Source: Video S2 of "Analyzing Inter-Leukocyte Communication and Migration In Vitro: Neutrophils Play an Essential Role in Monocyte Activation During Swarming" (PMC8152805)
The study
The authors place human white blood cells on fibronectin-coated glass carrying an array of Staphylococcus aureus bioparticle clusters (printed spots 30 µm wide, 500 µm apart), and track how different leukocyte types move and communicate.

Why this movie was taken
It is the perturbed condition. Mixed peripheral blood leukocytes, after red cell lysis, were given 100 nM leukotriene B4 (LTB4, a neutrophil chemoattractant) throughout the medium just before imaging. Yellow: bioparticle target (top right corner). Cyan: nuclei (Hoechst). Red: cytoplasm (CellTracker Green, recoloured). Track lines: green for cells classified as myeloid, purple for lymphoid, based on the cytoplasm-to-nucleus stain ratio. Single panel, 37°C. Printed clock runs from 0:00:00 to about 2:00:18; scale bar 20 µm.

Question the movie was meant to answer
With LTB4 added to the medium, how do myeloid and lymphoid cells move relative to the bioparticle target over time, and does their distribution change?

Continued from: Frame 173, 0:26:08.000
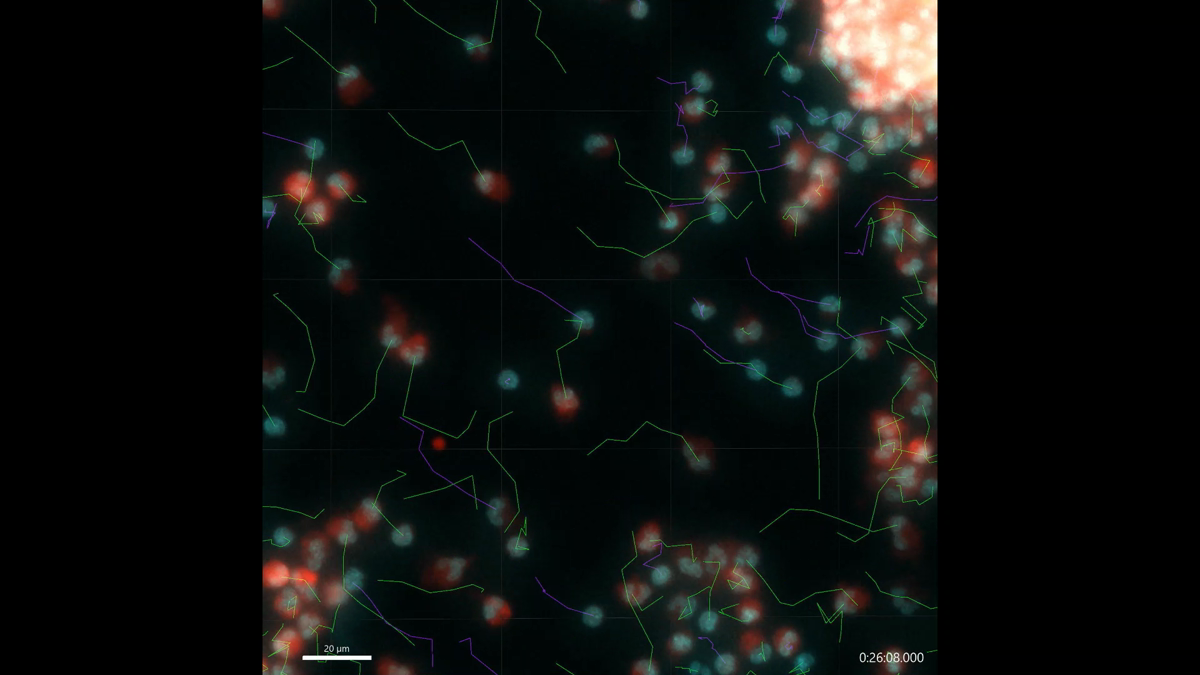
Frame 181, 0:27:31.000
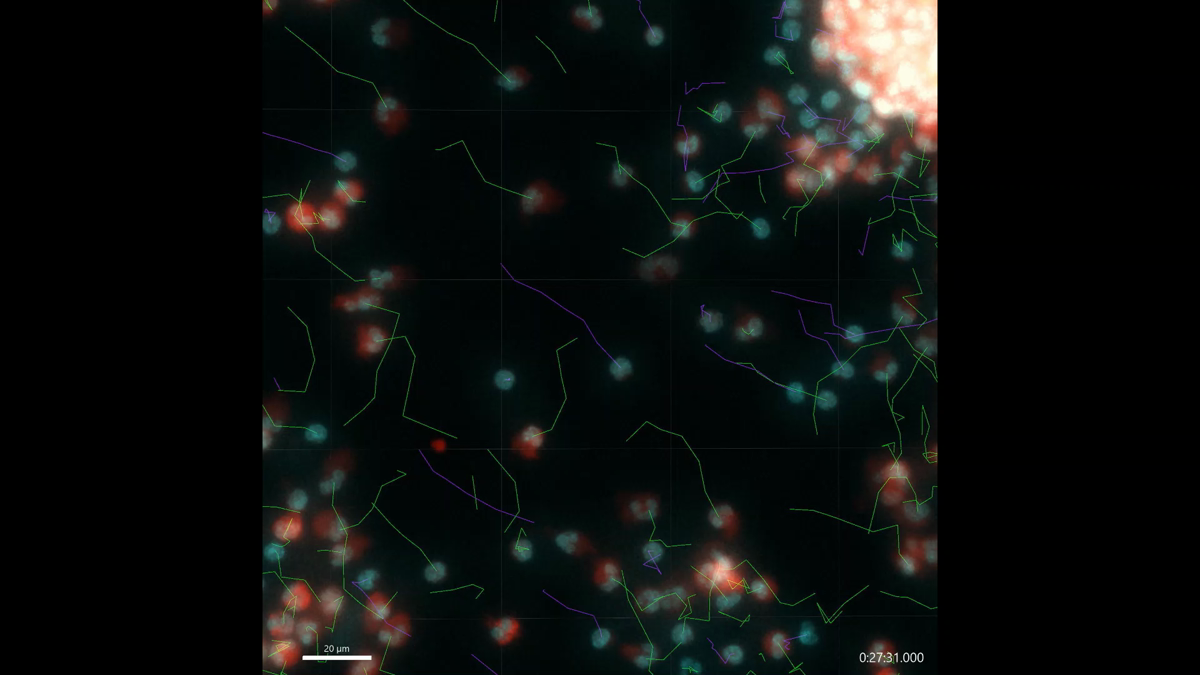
Capture near the bacteria and self-aggregation are both active in the myeloid cells now. The dense mass stays on the target, while several myeloid cells to its lower right shift roughly 10 µm toward it by 26:49. By 27:31 their former column has thinned and the mass reaches farther down, probably by recruitment, though individual cells cannot be followed into it. The separate group below the target gains members and spreads sideways beneath it. This suits short-range attraction not masked by LTB4.

The lower-centre rosette, which I described as coming apart, has re-formed: its ring closes around a CellTracker-bright core. One cell crawls about 20 µm toward it, and a cytoplasm-rich cell tracked as lymphoid also approaches. Reversible adhesion, perhaps with local cues, would explain this cycling.

Lymphoid cells drift about 10–18 µm along shared paths again, with one stationary. Some upper-left myeloid cells share that heading, so flow may contribute, but a pair left of centre crawls against it.

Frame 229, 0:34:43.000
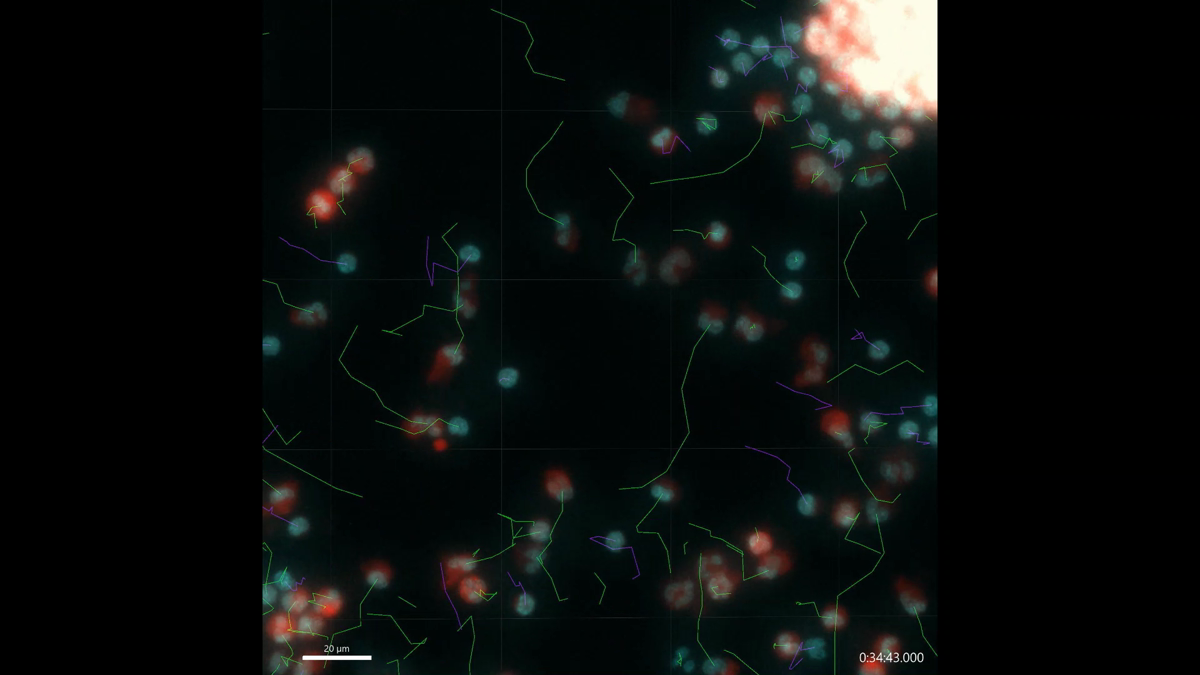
The myeloid cells at the bacteria now form a self-contained mass, while aggregates elsewhere keep turning over. Myeloid cells below the target string upward into its lower edge by 28:12, and by 29:32 fewer remain outside, so some probably merged. Later the mass tightens and extends slightly leftward. Its signal is now saturated on display, so brightness cannot count cells. Compact nuclei have become more numerous along its left flank but stay outside, which suggests lymphoid cells gather nearby without joining; some could be poorly stained myeloid cells.

One myeloid cell from left of centre crawls about 65 µm to the target's outskirts, at 9–10 µm/min, yet another in the upper half heads away. On average, open-field myeloid cells still advance toward the target at about 3 µm/min, so longer-range guidance is likely even though not every cell obeys it.

The rosette loosens after 30:53, and a new clump to its left forms and disperses, again showing reversible adhesion. The upper-left trio persists. One lymphoid cell glides steadily about 65 µm away from the target, but another reverses and one stays put, so drift alone is insufficient.

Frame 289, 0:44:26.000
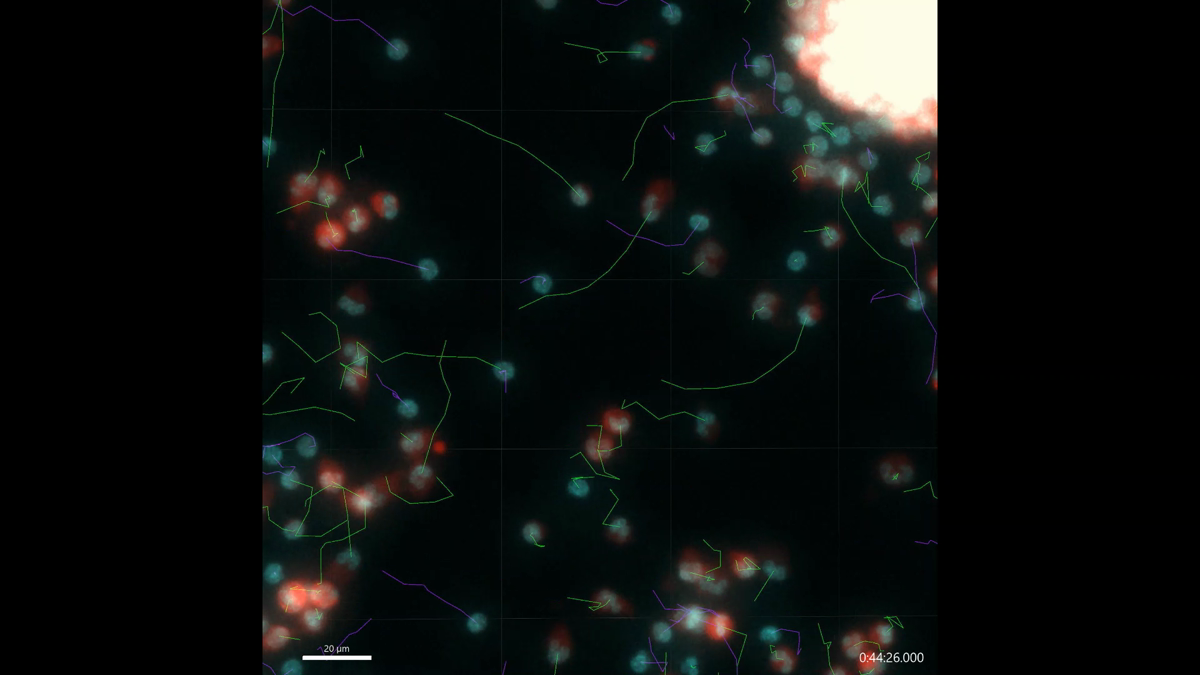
Guidance toward the bacteria persists as the swarm grows. Several myeloid cells between the centre and the target follow long, smooth paths that bend toward it, and the open-field cells gain about 2 µm/min on average. One covers about 40 µm from 40:58, at roughly 12 µm/min. The zone below the target loses most of its myeloid cells as others track upward from it. The mass widens by several micrometres and extends farther down, so recruitment probably contributes. A growing swarm may be emitting cues that uniform LTB4 does not mask, perhaps CXCL8 or complement fragments. The far-left cells still head elsewhere, so the pull is not field-wide.

Away from bacteria, the upper-left trio grows to about five cells by 40:58, then loosens. A centre clump forms at the same time and partly opens by 44:26, again showing reversible adhesion.

Dispersed lymphoid cells keep gliding across and slightly down, while one stays put. Compact nuclei remain outside the mass, shifting along its margin. Drift against this obstacle might collect them there without chemotaxis.

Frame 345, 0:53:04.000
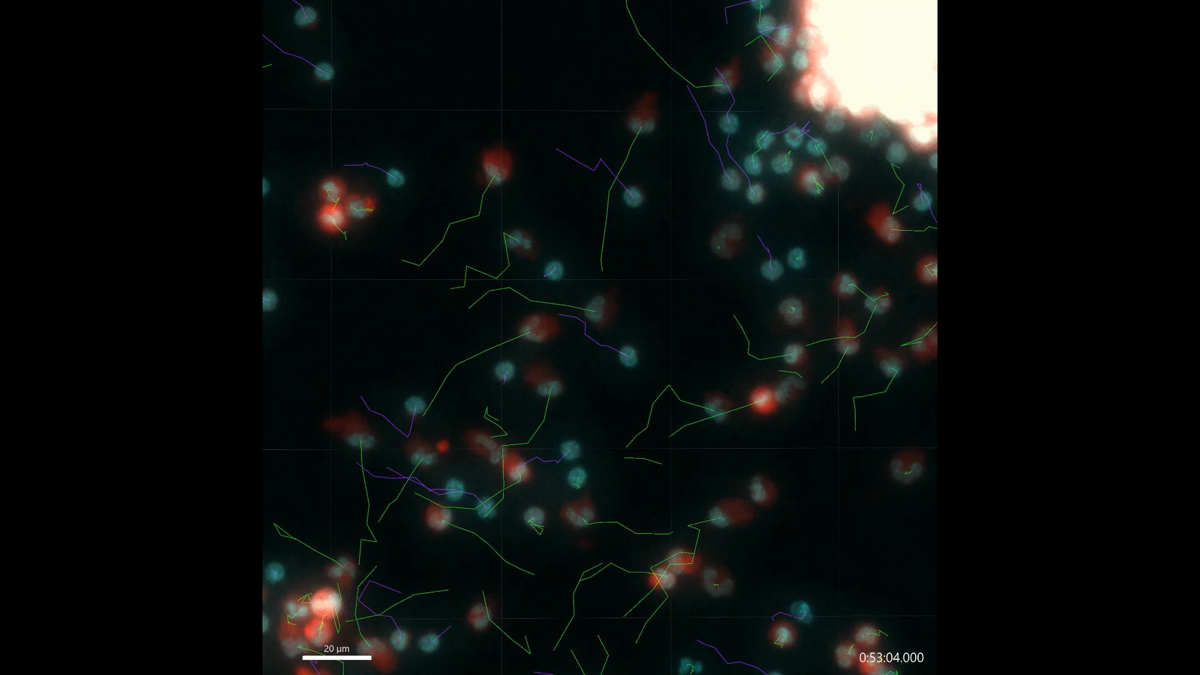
Some myeloid cells make long runs from the centre and lower half toward the target's side of the field, although the population's bias is now weak, about 1 µm/min. A CellTracker-bright cell leaves the lower-centre rosette, crawls upward and, from about 49:47, curves toward the target, covering roughly 70 µm at about 10 µm/min. Another leaves the centre pair and travels a similar distance upward. Several left-half cells also head up or across, but others still crawl left, so cues from the swarm probably bias motion rather than dictate it.

The zone below the target, which had been emptying, refills with separate myeloid cells. The mass gains only a few micrometres at its lower edge while its left margin makes no clear advance, suggesting limited recruitment with compaction.

The rosette disperses, and a dense knot near the lower left forms and opens within about three minutes, so adhesion away from bacteria remains reversible.

Compact nuclei multiply outside the mass as lymphoid cells glide in from above and others pass across the left half, consistent with drift. Some stay put.

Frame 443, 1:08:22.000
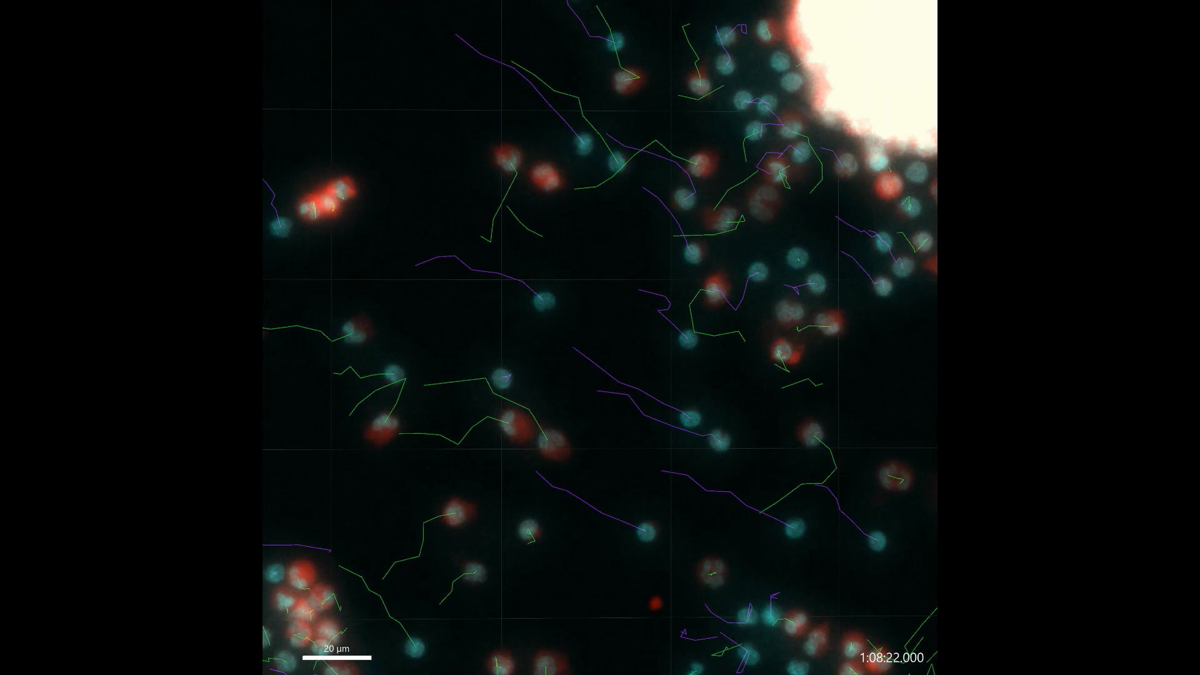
Myeloid cells keep reaching the target and probably joining its swarm, while the open field thins. From 0:55 to 1:00 several crawl up from the lower right along long paths, and others approach from the centre. By about 1:00 recruits stud the mass's left margin, which is smoother and slightly wider by 1:08, consistent with merging and compaction. A bright cell stays just outside the edge from 1:05, so arrival does not guarantee entry. Swarm-derived cues could still be biasing motion despite uniform LTB4, though some left-half myeloid cells head down and across.

Away from bacteria, the upper-left group tightens into a short row and the lower-left clump persists, so some self-adhesions last longer than I implied.

Many lymphoid cells glide 30–50 µm along parallel paths, across and down past the target. The once-stationary debris speck now travels about 75 µm in a similar direction, so it no longer argues against flow and makes passive drift the best explanation. A few lymphoid cells stay put, probably through stronger adhesion, and compact nuclei still border the mass without clearly entering it.

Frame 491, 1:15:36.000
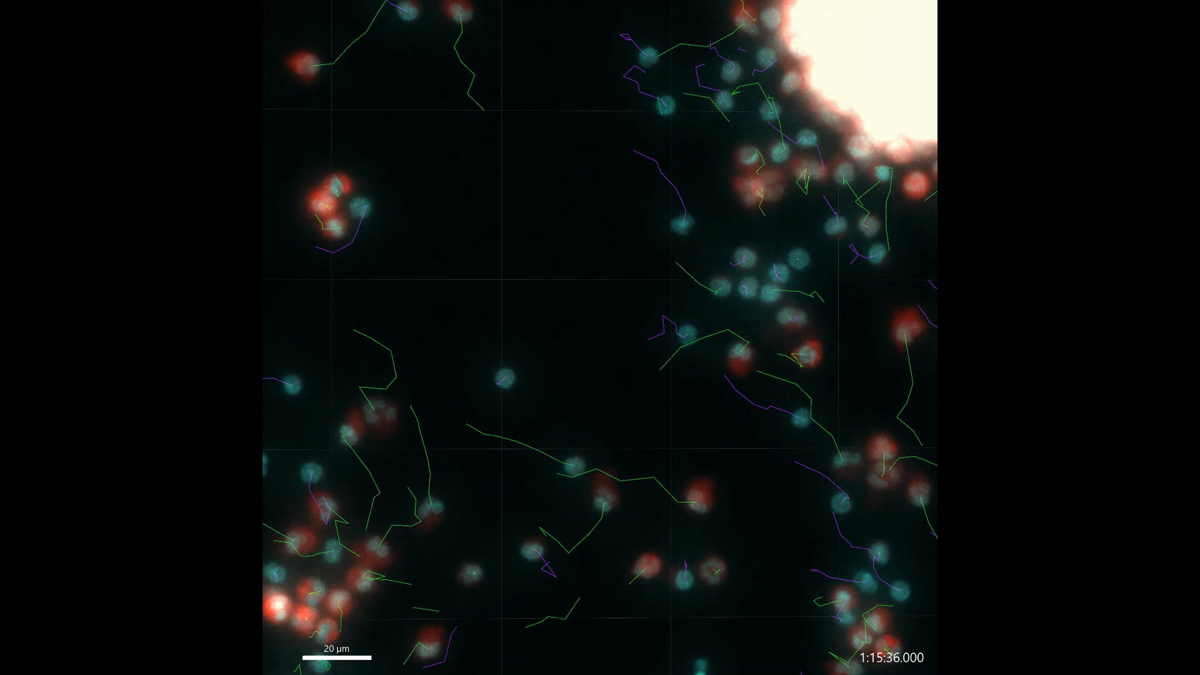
Myeloid cells are still being recruited, but more now seem to stall outside the swarm than merge with it. From the upper centre, several crawl toward the target and reach its left margin, now studded with cells, though the mass barely widens. One cell coming up from below joins others just outside the margin by 1:11:42, forming a satellite clump that persists. Crowding or mutual adhesion, perhaps aided by local cues, could hold them there. Another crawls about 35 µm up from the lower right, but one of the upper pair heads away, so guidance remains partial. The lower-left clump loosens as myeloid cells gather around it.

Compact nuclei collect in a patch of about six below the satellite clump. Many lymphoid cells still glide with the debris, favouring drift, but one curves around the upper-left myeloid group as it reorganises, probably through contact. Some cytoplasm-poor gliding cells carry myeloid tracks, so misclassification runs both ways.

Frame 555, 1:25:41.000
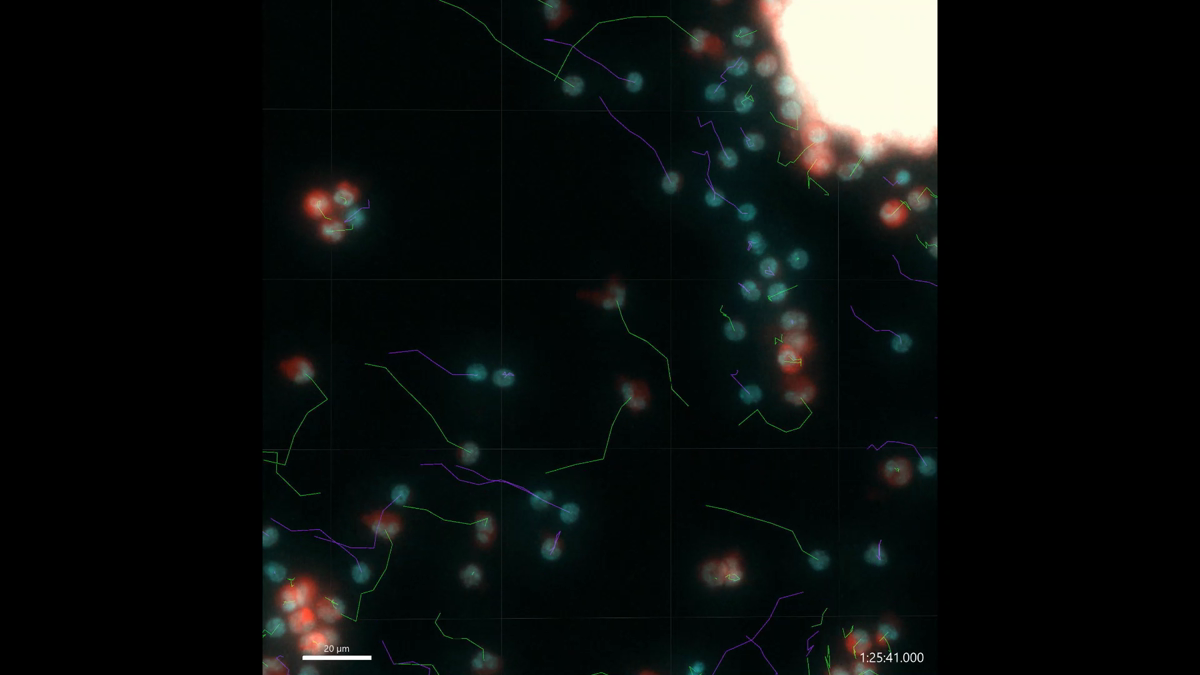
Myeloid cells stalled outside the swarm can still reach it. The satellite clump loosens by 1:19, and over the next six minutes some of its cells move up and pack against the lower-left margin. The mass's visible outline grows by about a tenth in this interval, while its left and lower edges hardly shift, consistent with new cells filling the corner between them. One polarised cell crosses the upper field to the target's outskirts, covering about 100 µm in eight to nine minutes. It climbs nearly 40 µm of the way while lymphoid neighbours slide down, so it is crawling, probably biased by swarm cues despite uniform LTB4. Of two cells climbing through the centre, however, only one veers toward the target.

Farther below, a myeloid cell joins others to form a tight column. The upper-left group holds, while the lower-left one recompacts and its surroundings thin.

Lymphoid cells glide down from the target's left flank and line up above the compact-nucleus patch, but one cell leaves it, so retention there is loose. Another lymphoid cell glides up beside a stationary one, favouring drift with uneven adhesion. The one that rounded the upper-left group remains against it, probably by contact adhesion.

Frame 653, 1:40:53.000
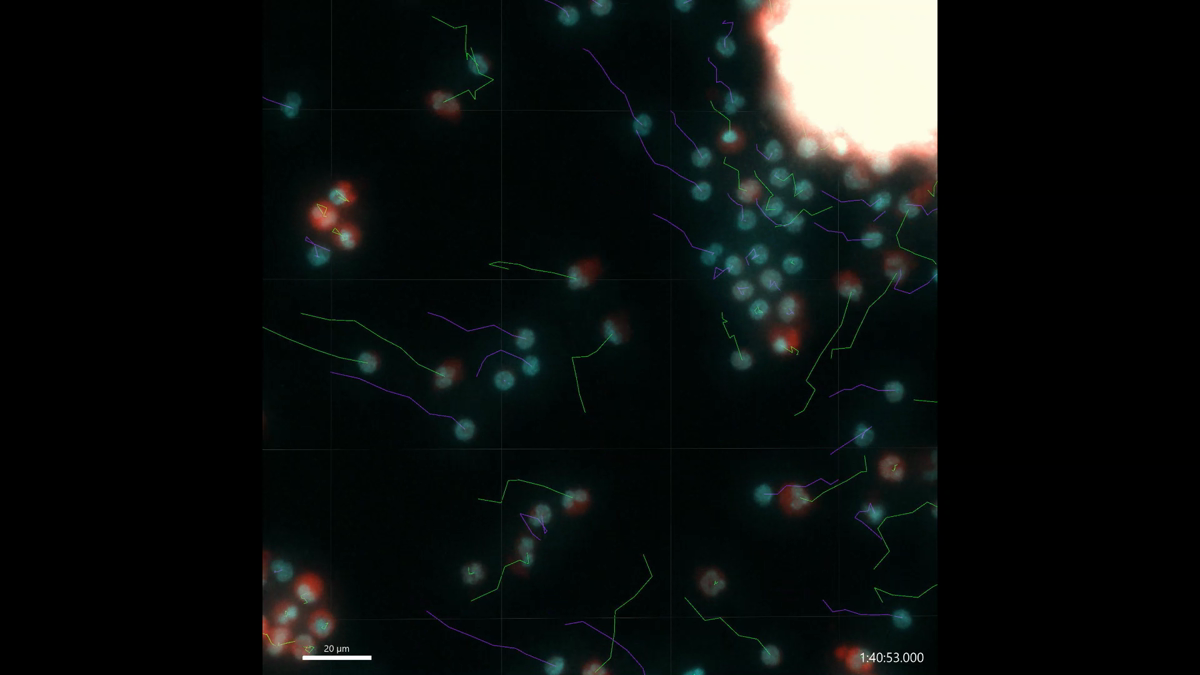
Myeloid cells keep reaching the swarm, but the clearest change is a broadening halo of compact-nucleus cells. About twenty now occupy a patch at the target's lower left, as cells along its left flank slide down and others glide in from above. Many then only jitter, so they are held there. Drift plus adhesion or crowding remains likely, although swarm cues could help. The patch is not purely lymphoid: two myeloid-tracked cells cross the upper field and stop there by 1:31.

The column below compacts at 1:28, then opens upward. Some of its CellTracker-rich cells probably pass through the patch to the mass's underside by 1:35, while a bright one remains at the patch's lower tip. Later, two myeloid cells crawl about 40 µm toward the underside, but others head down or away, so guidance stays partial. The mass still enlarges: its visible outline gains about an eighth and its left and lower margins advance 2–3 µm, consistent with continued recruitment.

Left of centre, the long-stationary lymphoid cell stays fixed. The neighbour that lodged beside it earlier slips around it after about 1:37 and moves on, and another passes through. Lymphoid anchoring is therefore firm in some cells and temporary in others.

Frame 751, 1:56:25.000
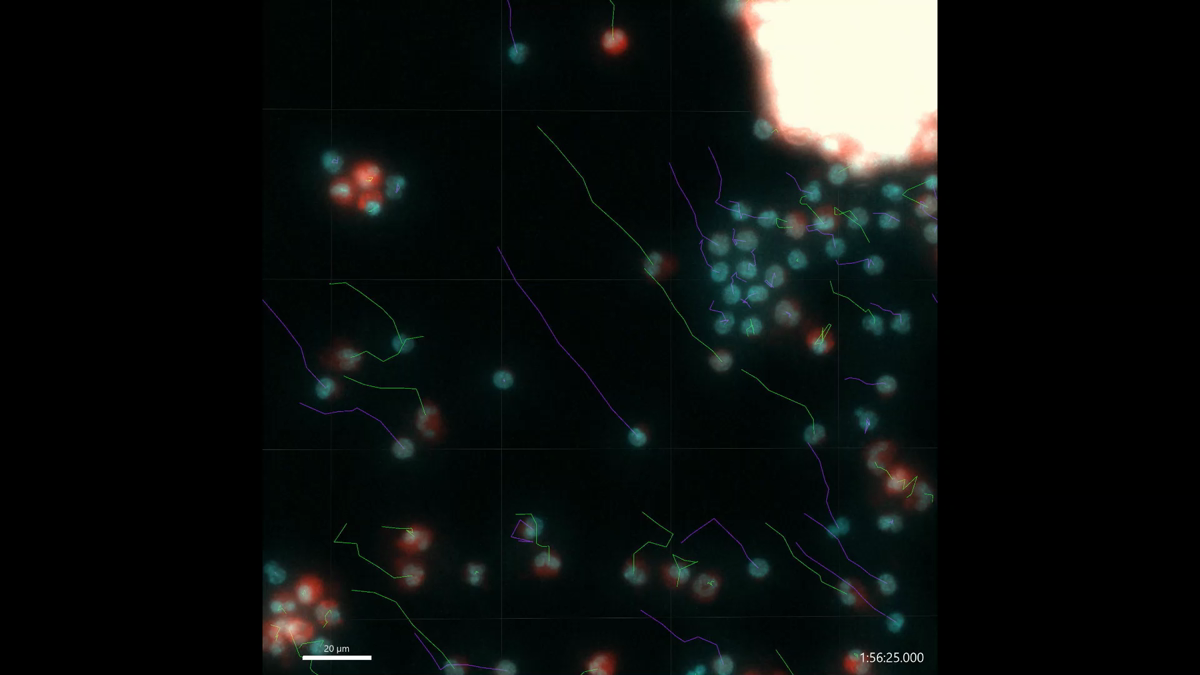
The swarm keeps enlarging until about 1:52, then levels off. Its visible outline gains roughly 15% and its left margin advances about 3 µm, with the clearest step near 1:50, before the area falls slightly. Late recruitment or further piling up could explain this; display saturation hides which.

The compact-nucleus halo is reshaped rather than enlarged. Gliding cells and those on the target's left flank slide down into the patch, which packs more tightly and spreads below the mass, emptying most of that flank. About two dozen such cells remain within 75 µm of the mass, so arrivals and departures roughly balance. Two cytoplasm-bearing cells move down with it rather than merging, so the halo is still mixed.

Lymphoid paths have steepened to the same slope as several myeloid-tracked ones, and one lymphoid cell covers about 125 µm from 1:48. Flow probably carries both types. Directed crawling persists, however: one myeloid cell climbs about 38 µm against the drift to the target's left flank by 1:50:54, though its entry cannot be followed.

The upper-left myeloid group exchanges members, then tightens. A lymphoid cell stops against it by 1:45 and stays, whereas another glides past, suggesting selective contact adhesion.

